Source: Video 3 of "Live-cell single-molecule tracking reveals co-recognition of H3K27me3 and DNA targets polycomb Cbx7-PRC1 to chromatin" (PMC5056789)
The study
The authors track individual molecules of the Polycomb proteins Cbx2, Cbx4, Cbx6, Cbx7 and Cbx8 in living mouse embryonic stem cells, in normal and mutant lines, to study how these proteins interact with chromatin.

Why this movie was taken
It is one of a set with one movie per Cbx protein in wild-type (PGK12.1) cells, used to measure diffusion and the share of molecules in each mobility class. Cbx2 carries an N-terminal HaloTag, is stably integrated and is expressed at a low basal level without doxycycline. A low dose of the dye JF549 HaloTag ligand labels only some molecules, so that single ones can be seen as spots (shown in green). Imaging is by inclined thin illumination (HILO), a 2D view of motion in 3D. Exposure is 30 ms with no dark interval; the printed clock runs from 0 to 14970 ms over 500 frames. Scale bar 2 µm. The nucleus is not outlined or separately stained.

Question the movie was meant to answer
How do single Cbx2 molecules move in the cell, and what share, if any, stay in place or move slowly or fast?

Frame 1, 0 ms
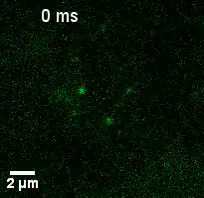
Cbx2 is a chromatin-binding subunit of Polycomb repressive complex 1 (PRC1), which helps keep developmental genes silent in embryonic stem cells. From other work, its chromodomain recognises H3K27me3, the mark laid down by PRC2, its AT-hook and basic stretches contact DNA, and its C-terminal Cbox joins it to RING1B and the rest of PRC1. To find targets, a molecule must alternate between diffusing through the nucleoplasm, brief probing contacts and longer binding. This experiment asks how HaloTag-Cbx2 molecules divide among those states, with expression and dye kept low so that individuals can be resolved.

At the start, a few labelled Cbx2 molecules are already separable: two compact, bright spots about 3 µm apart and a fainter one a few micrometres away, close enough to share one nucleus, though no nuclear boundary is marked. A freely diffusing protein would probably travel several tenths of a micrometre or more during the 30 ms exposure and smear, so the compact spots are candidates for chromatin-bound or slow Cbx2. The dim haze beside the brightest spot could be fast or out-of-focus molecules, or cell background. One frame cannot prove binding; that needs a molecule to hold its place across successive exposures.

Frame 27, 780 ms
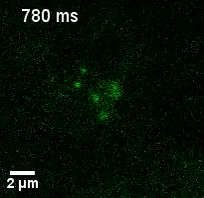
Cbx2 molecules are dividing between holding at sites and moving through the nucleoplasm, and both behaviours appear within 0.8 s. One compact molecule first lingers within about 0.3 µm of a site from 120 to 240 ms, lies about 0.6 µm away from 270 to 360 ms, steps back, and then from 510 to 780 ms keeps its place to within roughly 0.1 µm. If it is one molecule, it was probably moving slowly around its target before being captured; replacement by another cannot be excluded. Only the record from 510 ms is what chromatin-bound Cbx2 should show. A neighbour about 0.5-1 µm away comes and goes.

The lower of the two bright starting molecules barely moved until 240 ms but was gone by 270 ms, through release, movement out of the thin focal layer or dye bleaching. A much dimmer signal about 2.3 µm below the held one keeps its place to about 660 ms, perhaps Cbx2 bound near the edge of focus. The brightest starting spot did not hold: it shifted almost 1 µm by 120 ms or was replaced, so compactness alone was weak evidence for binding.

At 780 ms, broader, softer signals appear beside the steady spot, spread over about a micrometre. These are probably Cbx2 molecules diffusing during the 30 ms exposure, or molecules slightly out of focus.

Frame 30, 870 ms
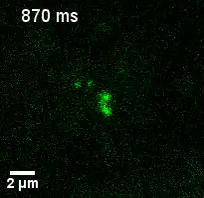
Cbx2 molecules at neighbouring sites now behave differently: one stays put while others appear to break away within a single 30 ms exposure. The molecule that settled at 510 ms holds to within 0.1 µm through 870 ms, which strengthens the case for chromatin binding. Its neighbour about 1 µm away barely moves from 780 to 810 ms, then appears stretched about 0.6 µm away and, 30 ms later, roughly 1 µm further on. If this is one molecule, it probably let go of a brief contact and began diffusing freely; another molecule entering focus could look similar.

A third Cbx2 signal keeps its place to 840 ms while sharpening and brightening, probably by moving into focus. At 870 ms a bright, two-lobed signal about 2 µm long replaces it. Motion of one molecule would dilute its light, yet both lobes are strong, so two or more molecules are likelier. The broad, soft signals meanwhile shift or fade within one or two exposures, consistent with fast molecules crossing the focal layer.

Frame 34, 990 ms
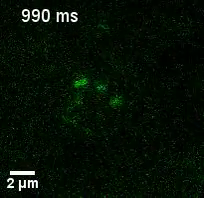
Cbx2 molecules within a few micrometres of each other are behaving differently: one stays on its site while its neighbours wander. The long-held molecule stays within about 0.1 µm through 960 ms. At 990 ms its signal becomes a short bar, probably because the neighbour has moved in from about 1 µm to roughly 0.5 µm away and the two now overlap. That neighbour softens and spreads at 930-960 ms, as expected of Cbx2 moving slowly or only briefly touching chromatin.

The two-lobed signal resolves at 900 ms into spots about 1.4 µm apart, supporting at least two molecules. The upper one barely moves from 870 to 900 ms. The spots then draw closer, dim, and are about 1.6 µm apart at 990 ms. If these are the same molecules, most later steps are 0.3-0.6 µm per exposure, too large for stable binding and suggesting diffusion after a brief pause. Crossed identities or new arrivals remain possible. A faint trail near the held molecule may be fast Cbx2 or background.

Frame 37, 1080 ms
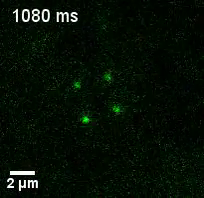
Several Cbx2 molecules shift from wandering to holding nearly still, as expected when molecules searching the nucleus touch chromatin. By 1080 ms four compact molecules are resolved and most of the diffuse signal between them has gone. The long-held molecule is again a single spot, still within about 0.1 µm of its site, so the bar at 990 ms was probably an overlap with a passing neighbour rather than movement of the bound molecule.

A second molecule appears about 1 µm from the nearest earlier signal at 1020 ms, then stays within about 0.2 µm for two exposures. A third, below, sharpens at 1050 ms and holds its place while brightening, through capture in focus or arrival from another depth. The fourth stretches into a dim streak over 1 µm long at 1050 ms, then becomes compact: probably diffusion followed by slowing, though replacement is possible. Only the first has held long enough to suggest stable binding; the others may be brief probing contacts.

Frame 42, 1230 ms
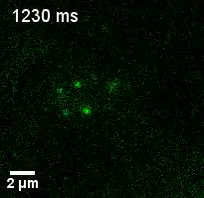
Only one of the four Cbx2 molecules holds its site throughout; the others resume moving, which supports the earlier suggestion that those pauses were brief contacts. The long-held molecule stays within about 0.1 µm, extending its apparent residence to roughly 0.7 s. That is much longer than its neighbours' pauses, as expected if several chromatin contacts hold Cbx2 in place.

The molecule below it shifts about 0.5 µm by 1110 ms and 0.9 µm more by 1140 ms, then stays within about 0.2 µm through 1230 ms. If it is one molecule, it probably left one site, diffused for one or two exposures and was caught at another about 0.7 µm away.

On the far side, the other two become hard to follow as extra signals appear at 1110 ms; by 1230 ms only a broad haze remains, through diffusion, focus loss or bleaching. Two dim signals emerge opposite by 1200 ms. The lower barely moves by 1230 ms, perhaps a slow molecule slightly out of focus.

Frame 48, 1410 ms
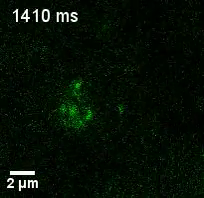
Cbx2 molecules go from mostly pausing or creeping to mostly moving, with one clear exception. The long-held molecule stays within about 0.1 µm through 1380 ms, taking its apparent residence to nearly 0.9 s. At 1410 ms its core is still there but a faint tail reaches toward the lower group; as at 990 ms, a passing neighbour is likelier than release.

Below it, two molecules show an intermediate behaviour. One shifts about 0.4 µm out and back between 1260 and 1320 ms; the other moves about 0.7 µm by 1290 ms, then mostly drifts 0.1-0.25 µm per exposure to 1380 ms. If identities hold, these are probably slow molecules repeatedly touching nearby chromatin, although a neighbour that vanishes after 1290 ms could have swapped in.

The far-side molecules are gone by 1350 ms. At 1410 ms the lower group becomes a broad cloud with several brighter cores, more light than one or two molecules should give. Several Cbx2 molecules are probably diffusing through focus together there, and another appears about 2.5 µm away.

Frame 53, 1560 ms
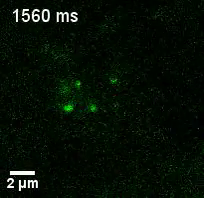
The Cbx2 molecules that were diffusing together slow down or leave focus, so the population again splits into one held, a few slow and several fast. The long-held molecule stays within about 0.15 µm, taking its apparent residence past 1.0 s; the tail at 1410 ms has gone by 1440 ms, favouring a passing neighbour over release.

The lower cloud resolves by 1440 ms into several compact cores, supporting the view that it was several molecules. One barely moves until 1470 ms, then dims and is lost, a brief contact or bleaching. Another steps 0.3-0.6 µm per exposure yet ends only about 0.4 µm from its 1440 ms position: probably slow, locally restricted movement with repeated chromatin contacts.

A molecule appears beside them at 1530 ms, keeps its place and brightens by 1560 ms. Its neighbour 1 µm away vanishes, having joined it or dispersed into the nearby haze. Opposite, a streak about 1 µm long becomes a spot, then is lost; the 1560 ms spot may be its return or another molecule.

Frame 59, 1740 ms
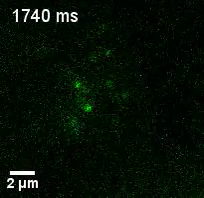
Cbx2 molecules near one another are sampling all the mobility states: stable holding, slow local wandering and faster diffusion. The long-held molecule stays within about 0.1 µm through 1740 ms, taking its apparent residence to roughly 1.2 s.

Below it, one molecule steps 0.2-0.4 µm in every exposure, a path near 2 µm, yet finishes only about 0.4 µm from its start. It stays compact, so it is probably slow, perhaps meeting chromatin repeatedly or diffusing as part of a large PRC1 assembly; chance alone can also bring a short walk back.

The bright molecule to its left splits into two lobes at 1590 ms, suggesting two molecules. One compact spot remains nearby at 1650-1680 ms, then gives way to haze, consistent with release. On the far side, another jumps about 0.8 µm per exposure, pauses near 1620-1650 ms, then moves again. A signal between the groups lasts just two exposures, while a faint newcomer beyond them barely moves from 1680 ms.

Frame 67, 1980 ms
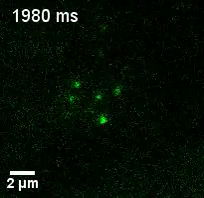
Cbx2 molecules pass from fast movement toward slower, compact states, ending with five separable spots, but only one has a long record of holding. That molecule stays within about 0.1 µm through 1980 ms, taking its apparent residence to nearly 1.5 s, although rapid replacement at the same site cannot be excluded.

The slow wanderer beneath it shifts about 0.25 µm by 1770 ms and is gone by 1830 ms, through escape from its neighbourhood, focus loss or bleaching. On the far side, a streak over 1 µm long at 1770 ms gives way to a compact spot by 1860 ms, consistent with diffusion followed by slowing.

The clearest candidate for capture is a molecule that appears below these at 1860 ms, drifts about 0.4 µm by 1950 ms, then barely moves while brightening, perhaps also settling into focus. Two others still shift about 0.3 µm in the last exposure, so compactness does not yet mean stable binding. The faint distant newcomer stays near its place to 1890 ms, then is lost.

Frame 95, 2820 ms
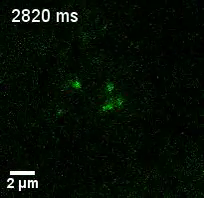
Cbx2 still divides into one stable holder and a shifting population around it. The long-held molecule stays within about 0.1 µm in every exposure through 2820 ms, taking its apparent residence to about 2.3 s, so any exchange at that site would have to fall between consecutive exposures. Its soft shoulder and extra brightness near 2820 ms are probably another passing neighbour.

The capture candidate from 1980 ms did not last: by 2130 ms only dim haze remains at its place, so it was at best a brief contact, ended by release, focus loss or bleaching. The other three compact molecules are gone too.

On the far side, Cbx2 signals reappear within about 0.4 µm of one another from 2250 to 2550 ms, then a second lies about 1.7 µm above. By 2670 ms they form a chain with several cores, and by 2820 ms two softer spots and a streak about 1 µm long. Several molecules are probably moving slowly there or visiting in turn; a local cluster of Polycomb sites could favour this, but chance crowding could too.

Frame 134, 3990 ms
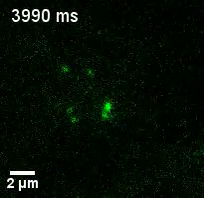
Cbx2 occupancy shifts from one long-lived site to others. The long-held molecule stays within about 0.1 µm through 3840 ms and is missing in the next exposure, ending an apparent residence of about 3.3 s. Such a single-step loss fits either release or bleaching. No new spot appears beside the site at once, although a compact one about 1.5 µm away at 3960 ms could be the released molecule.

Meanwhile a second holding site has emerged on the far side. From 3000 to 3990 ms a bright Cbx2 signal stays within about 0.2 µm, close to the middle of the 2820 ms streak. This supports local capture there, although its brightness and a second lobe about 0.8 µm below suggest several molecules or visitors in turn.

Opposite, two dimmer molecules about 0.8 µm apart keep their places from 3600 to 3990 ms, so they too are binding candidates.

An upper molecule shows the clearest intermediate movement so far. It can be followed in every exposure from 3360 to 3990 ms, typically stepping about 0.13 µm, against 0.05 µm for the held molecule, yet it stays within roughly half a micrometre. That is too mobile for the stable state and too confined for free diffusion: probably repeated contacts within a neighbourhood, a large complex, or attachment to moving chromatin.

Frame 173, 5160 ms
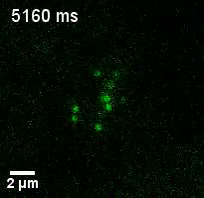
Cbx2 molecules at two places pass the test of staying put, so stable holding is not peculiar to the first site. The far-side site stays occupied within about 0.2 µm through 5160 ms, for an apparent residence near 2.2 s, while extra lobes and softer signals come and go around its core. At about 4980 ms the core dims, and from 5010 ms a second compact signal sits about 0.7 µm away and keeps its place. A molecule from the core may have shifted to a neighbouring site, or one may have been lost as another arrived.

Opposite, the lower molecule of the pair stays within about 0.1 µm, reaching roughly 1.6 s. Its partner holds until about 4800 ms, then is lost; the 5160 ms spot sits about 0.5 µm aside, so it is probably a newcomer or a molecule rebound nearby.

The upper slow molecule keeps to its neighbourhood until 4350 ms, roughly 1 s in all, then takes a step near 0.5 µm and is lost by 4470 ms, as if its confinement ended. From about 4920 ms two dim Cbx2 signals beyond the far-side site stay within about 0.2 µm, possibly bound molecules near the edge of focus. A compact molecule below that site is new at 5160 ms, so its binding is untested.

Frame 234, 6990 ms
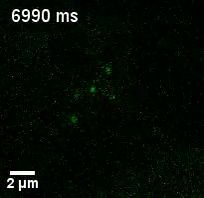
Cbx2 near the far-side site occupies two neighbouring holding positions that empty almost together. Two compact signals about 0.7 µm apart each stay within about 0.2 µm through 6930 ms, so the 5160 ms second spot was probably bound too, not just passing. A broad signal around the upper one at 5460-5760 ms and a third spot at 6060 ms probably mark visitors. Apparent residence reaches nearly 4.0 s at the original position and 1.9 s at the second, though molecules could have exchanged.

The second signal is nearly gone at 6960 ms and the original at 6990 ms. Release or bleaching could explain either; losing both within one or two exposures may be chance, or a shared cause such as the locus moving out of focus. The holder opposite also dims then, without moving, which fits a small focus change. The compact spot over 1 µm away at 6990 ms was already wandering there beforehand, so it is unlikely to be an escapee.

Opposite, the lower molecule stays within about 0.1 µm, reaching roughly 3.4 s. Its partner and the newcomer below the far-side site are gone by 5460 ms. Two dim signals beyond the far-side site hold within about 0.2 µm until 5610-5640 ms, about 0.7 s each, so brief holding lies between the passing contacts and the long records; other upper molecules keep changing place.

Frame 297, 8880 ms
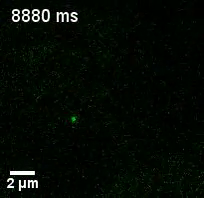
Cbx2 ends this interval with one molecule still held and no other clear signal nearby, after several others paused for tenths of a second. The holder, the lower molecule of the opposite pair, stays within about 0.1 µm in every exposure through 8880 ms, for an apparent residence near 5.3 s. Its earlier dimming did not signal loss: it dims again at 7920 ms, then brightens by 8250 ms, probably through small changes in depth.

About 2 µm above the emptied far-side positions, another molecule sharpens at 6990-7020 ms and stays within about 0.1 µm until roughly 7590 ms. This 0.6 s hold looks like capture ended by release or bleaching, while a second molecule beside it steps from place to place. On the far side a dimmer one keeps within about 0.2 µm from 7680 to 7980 ms. Two compact molecules about 0.8 µm apart at 7620 ms, by contrast, leave only a weak haze by 7920 ms.

An upper molecule lingers for about 0.1 s near 8700 ms, and by 8880 ms nothing clear accompanies the holder. The other labelled molecules have probably bleached or diffused out of focus; this need not mean that Cbx2 itself is depleted.

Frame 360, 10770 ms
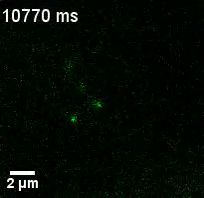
Labelled Cbx2 molecules return to the focal layer around the one that stays bound, so the near-empty view at 8880 ms did not mean the labelled pool was used up; at least some molecules had probably been out of focus or in a temporary dark dye state.

The holder stays within about 0.1 µm in every exposure, taking its apparent residence to nearly 7.2 s, the longest so far. Exchange would have to fall between consecutive exposures.

Most newcomers pass. One appears at 9180 ms and a signal lies about 0.5 µm away at 9510 ms, but by 9840 ms two dimmer ones flank that place, and both are gone by 10140 ms. One does linger: from 10020 to 10560 ms a dim signal stays within roughly 0.2-0.3 µm, only about 0.2 µm from the site the first long-held molecule left at 3840 ms, and it brightens over the last 0.1 s. It may be Cbx2 rebinding the same stretch of chromatin, at first slightly out of focus, though chance could place it there. By 10770 ms soft haze and a short streak about 2.3 µm from the holder remain, probably diffusing molecules.

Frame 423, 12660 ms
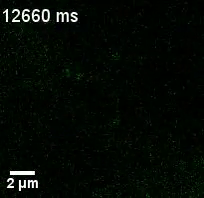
The longest-held Cbx2 molecule reaches the end of its record while a fainter one keeps its place elsewhere. The holder stays within about 0.15 µm in every exposure through 12630 ms and is missing at 12660 ms, closing an apparent residence of about 9.0 s. The loss takes a single step, so release and bleaching look the same; under continuous exposure, bleaching could cut the record short. It is brightest for just one exposure, at 12030 ms, so a visitor may have briefly overlapped it.

About 3.4 µm away, a dim signal stays within roughly 0.1-0.15 µm from about 10900 to 12660 ms, about 1.8 s. This is probably Cbx2 bound at the edge of the focal layer, and its persistence argues against a whole-field focus shift removing the holder.

Other molecules keep changing place: two bright ones at 12360 ms leave only weak signals 300 ms later, consistent with searching.

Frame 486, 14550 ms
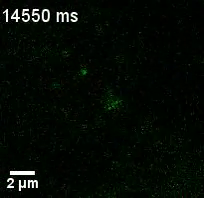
Cbx2 shows a form of holding not seen so clearly before: a broad signal that keeps its place. The dim holder from 12660 ms is missing by 12960 ms, through release, bleaching or focus loss. At about 13350 ms a soft signal roughly 1.2-1.3 µm wide, some three times the width of an in-focus molecule, appears over the far-side neighbourhood, centred about 0.4 µm from each of the two earlier holding positions. A streak about 1.5 µm long joins it at 13620 ms, probably a molecule diffusing during the exposure, and is gone by 13920 ms, but the broad signal stays within about 0.3 µm through 14550 ms, roughly 1.2 s.

A freely diffusing molecule should have left in that time, so this is probably chromatin-bound Cbx2 above or below focus, perhaps several molecules at one Polycomb-rich region; successive visitors cannot be excluded. Softness alone was therefore weak evidence for diffusion in earlier notes.

Compact molecules elsewhere at 14220 ms do not keep their places. Another, over 3 µm from the broad signal, appears at 14340 ms and holds within about 0.1 µm to 14550 ms, a candidate for binding.

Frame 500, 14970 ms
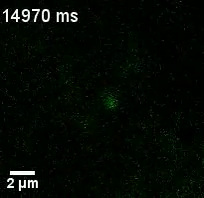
Cbx2 ends the movie with the same split among lasting, brief and almost no holding. The broad signal stays within about 0.3 µm, taking its apparent residence to about 1.6 s at the last frame, and it narrows from about 1.2 to 0.8 µm while brightening. That is what bound Cbx2 drifting toward focus would do, although several molecules or successive visitors remain possible.

The compact molecule over 3 µm away holds within about 0.1 µm through 14850 ms, roughly 0.5 s since it arrived. At 14910 ms its place is empty and two molecules lie about 0.6 and 1.3 µm away; either could be it, released, or both could be new. Both are gone by 14970 ms. Below, another alternates motion with short pauses, with steps of 0.6-0.8 µm between stays of two or three exposures, before fading to haze: probably a searching molecule making brief contacts, if it is one molecule.

The movie supports a stable fraction, lasting seconds at some sites, beside brief contacts, slow confined movement and fast movement. Their true shares need linked tracks from many cells, corrected for bleaching and focus loss.

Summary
Cbx2 helps PRC1 keep developmental genes silent, and it finds its sites by alternating between diffusion, brief chromatin contacts and longer binding. All three behaviours probably occur here within one small region, presumably one nucleus. One molecule hovered within about 0.6 µm of a site, settled at 510 ms and then held within about 0.1 µm until it vanished in one step after 3840 ms, while neighbours only paused: of four compact molecules at 1080 ms it alone kept its site through 1230 ms. From about 3000 ms a far-side site was occupied, joined from 5010 ms by a second position 0.7 µm away; both emptied within one or two exposures near 6960 ms. The longest record ran through every exposure from 3600 to 12630 ms, about 9 s, and was alone at 8880 ms. Shorter holds of 0.5-0.9 s appeared between these, for example at 4920-5640, 6990-7590 and 14340-14850 ms. A broad signal kept its place over the far-side neighbourhood from about 13350 ms to the end. Other molecules shifted, blurred into streaks or vanished, consistent with searching.

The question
The movie answers this partly. Some Cbx2 clearly stays in place, with about 0.05 µm of movement per exposure at the first site. Slow movement is also well supported: one molecule, followed in every exposure from 3360 to 4350 ms, typically stepped 0.13 µm and stayed within about half a micrometre. Fast movement is inferred from streaks and jumps of 0.6-1 µm, for example at 840-870 and 1050 ms. By a simple count, about 28% of detected spots belong to records lasting over 1 s and about half to records of 90 ms or less, against 77% over 1 s for histone H2A in the study's control movie. Cbx2 is therefore far less uniformly held than core chromatin. These are shares of spots, not of molecules: long records dominate the count, fast molecules blur or leave focus, noise adds single spots, and bleaching ends records. The movie of the tag with only a nuclear localisation signal gives 25% over 1 s from just four records, including one spot stationary for about 4 s, so a stationary spot alone does not prove specific binding.

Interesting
First, Cbx2 returned to the same neighbourhoods. The far-side region held two positions 0.7 µm apart (5010-6930 ms) and later the broad signal, centred about 0.4 µm from each; a dim molecule at 10020-10560 ms sat about 0.2 µm from the first holder's old site. These could be Polycomb-rich domains that recapture molecules; chance is possible, so confidence is low to moderate. Co-imaging RING1B or H3K27me3, and comparing arrivals with randomised positions, would test this.

Second, the slow confined molecule (3360-4350 ms) was neither fixed nor free. It could reflect repeated weak contacts, a large PRC1 assembly or binding to mobile chromatin; confidence in the behaviour is fairly high, in the cause low. Measuring confinement over many tracks, with Cbox or AT-hook mutants, could separate these.

Third, holding times ranged from a few exposures, through many near 0.5-0.9 s, to about 9 s, which could mean non-specific and specific binding. I am fairly confident about the range, but not that it forms two classes or that each record is one molecule. Bleaching acts on the same scale: H2A spots thin out about ninefold over 15 s in their control movie. Time-lapse imaging with dark intervals, in normal, PRC2-deficient and chromodomain-mutant cells, would test it.

